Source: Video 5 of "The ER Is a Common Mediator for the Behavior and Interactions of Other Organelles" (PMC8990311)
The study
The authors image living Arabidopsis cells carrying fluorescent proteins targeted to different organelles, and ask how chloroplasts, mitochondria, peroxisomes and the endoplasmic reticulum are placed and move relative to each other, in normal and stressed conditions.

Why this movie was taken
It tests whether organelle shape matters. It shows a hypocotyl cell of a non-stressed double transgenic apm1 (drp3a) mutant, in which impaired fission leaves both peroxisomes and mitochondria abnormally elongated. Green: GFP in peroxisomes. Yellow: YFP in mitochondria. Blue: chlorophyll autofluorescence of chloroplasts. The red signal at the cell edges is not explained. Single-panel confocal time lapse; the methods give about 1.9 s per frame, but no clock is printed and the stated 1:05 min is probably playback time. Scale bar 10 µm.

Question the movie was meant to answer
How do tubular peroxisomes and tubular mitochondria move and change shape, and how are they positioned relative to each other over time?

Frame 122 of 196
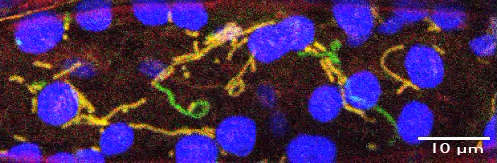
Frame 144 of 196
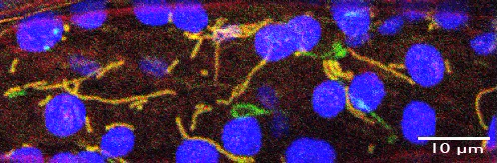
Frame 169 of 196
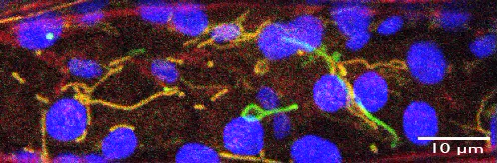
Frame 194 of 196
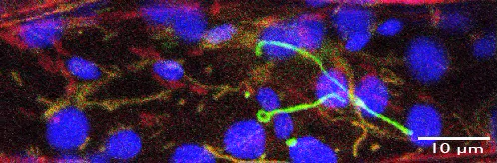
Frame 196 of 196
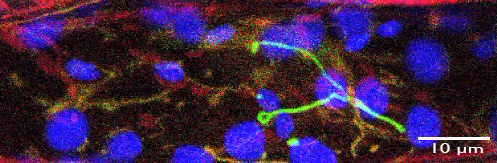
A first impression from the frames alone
A peroxisomal line over 20 µm long seems to form by end-to-end meeting of two earlier peroxisomes, then shifts as one unit. Seen: up to frame 151 there are two separate peroxisomal structures, the tubule spanning the chloroplast pair (present since about frame 73) and the irregular cluster by the two-lobed chloroplast. By frame 157, about 11 s later, signal runs almost continuously from the two-lobed chloroplast through the cluster and between the paired chloroplasts. It then extends at both ends, dims near the middle, and in frames 194-196 both ends shift the same way. Known: plant peroxisomes are generally not thought to fuse, and earlier notes cite photoconverted tubules that intermingled without mixing. Inference: either two tubules are mechanically coupled end to end on one track, or a thin extension was already present and filled. True fusion is the least likely reading but would be the most novel.

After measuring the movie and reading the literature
Focus step confounds an apparent peroxisome joining
In one event in one cell, a green peroxisome line about 23-28 µm long becomes visible just as the focal depth changes, so the movie cannot show that two peroxisomes met end to end, nor that they were already joined.

First, what cannot be tested: this is one event in one cell, in one optical slice and one peroxisome colour. Neither mixing of contents nor depth overlap can be measured, and no other movie of the paper is described as having tubular peroxisomes.

In this fission-impaired Arabidopsis cell peroxisomes form long green tubules. The first reader saw two of them apparently become one line more than 20 µm long at frames 151-157. The line is there: about 23 µm once visible, about 28 µm at the end.

Its appearance is confounded. Across frames 151-153, 5 of 20 chloroplast regions brighten, 11 dim and 4 hold, with almost no in-plane drift; it is the largest such change in the movie. The tail of an unrelated looped peroxisome more than triples in brightness, and a tubule already in view brightens too, while empty control boxes stay flat. A change of focal depth explains this best, though that is inferred. The upper arm also appears at about its lasting length, with its tip staying put until about frame 180, rather than growing in.

Was the line already joined? Only partly shown. Averaged frames reveal a dim middle section in nearly every sampled row from frame 104 on (14-16 of 16), and mitochondrial colour does not create it. But on single frames there is a gap in 14 of 16 frames before 152, against 8 of 45 afterwards, and the upper arm has no clear earlier trace. It also brightens about one frame after the control tubule. So a real approach of two tubules at that moment is not excluded; I give it about 20%.

The cluster does not clearly join the line: it later lies beside it and blurs away while the line stays sharp. Movement as one unit is weak. Tip steps are uncorrelated at three thresholds, and both ends go left together only in the last two intervals. With 16 noisy steps this does not prove independence either.

My reading, at about 70%, is that a focus step exposed one thin-waisted peroxisome or two overlapping ones, which then lengthened for an untested reason. One or two remains open. The source paper describes independent extension and dilation of such tubules and, in the passages read and all its figures, no joining. The same laboratory earlier found no fusion in 80 photoconverted tubules that overlapped, and saw long tubules break with ER movement. Nothing new is established, so I score it low.

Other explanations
(a) One thin-waisted peroxisome versus two overlapping tubules: undecided. For one: only 8 of 45 frames in 152-196 have a gap of at least 3 px, and the middle thins as the ends move apart. For two: gaps recur at frames 194-195, and tip motions are uncorrelated.
(b) Two peroxisomes really coming together near 152 with mechanical coupling (about 20%). For: gaps fall from 14/16 to 8/45 frames. Against: the same change is expected if dim signal simply brightens with focus; unrelated objects change together; no tip coupling.
(c) Membrane fusion (1-2%): no mixing test here; 0 of 80 photoconverted tubules fused in PMC3721060.
(d) YFP bleed-through as the bridge: unlikely, mitochondria-only pixels unmix to about zero.
(e) Codec keyframes about every 15 frames: do not explain lasting brightening of some chloroplasts and dimming of others.
Remainder (about 8%): unexplained.

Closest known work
Nearest, opened: PMC3721060, same laboratory, apm1/drp3a lines. Photoconverted tubules intermingled and glided over each other with no fusion in 80 tubules from 10 seedlings; long tubules were also seen to break in two as the ER reorganised. Same: mutant, overlapping long tubules. Different: two colours tested identity, and joint motion of two end-to-end tubules was not described in the passages read. Left as new: nothing established. Also opened: PMC4740372 (tubulation, constriction and beading under stress), PMC9110829 (review, apem1/drp3a has elongated, fewer peroxisomes; no peroxisome-peroxisome joining in the passages read), PMC8990311 (source).

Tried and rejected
Whole-image sharpness hardly changed at 151-153 and was indecisive; region-by-region chloroplast intensity was informative. Tip coupling was tested at three thresholds; no correlation, but 16 steps with noisy tips cannot prove independence. Prior full continuity before frame 151 was tested and not shown. In frames 76-100, 7-9 of 16 bridge rows also exceed the null, so the row test has some background from other objects and the onset of the bridge is not dated exactly. Path lengths before 152 are forced and not used. No exact repeated frames.

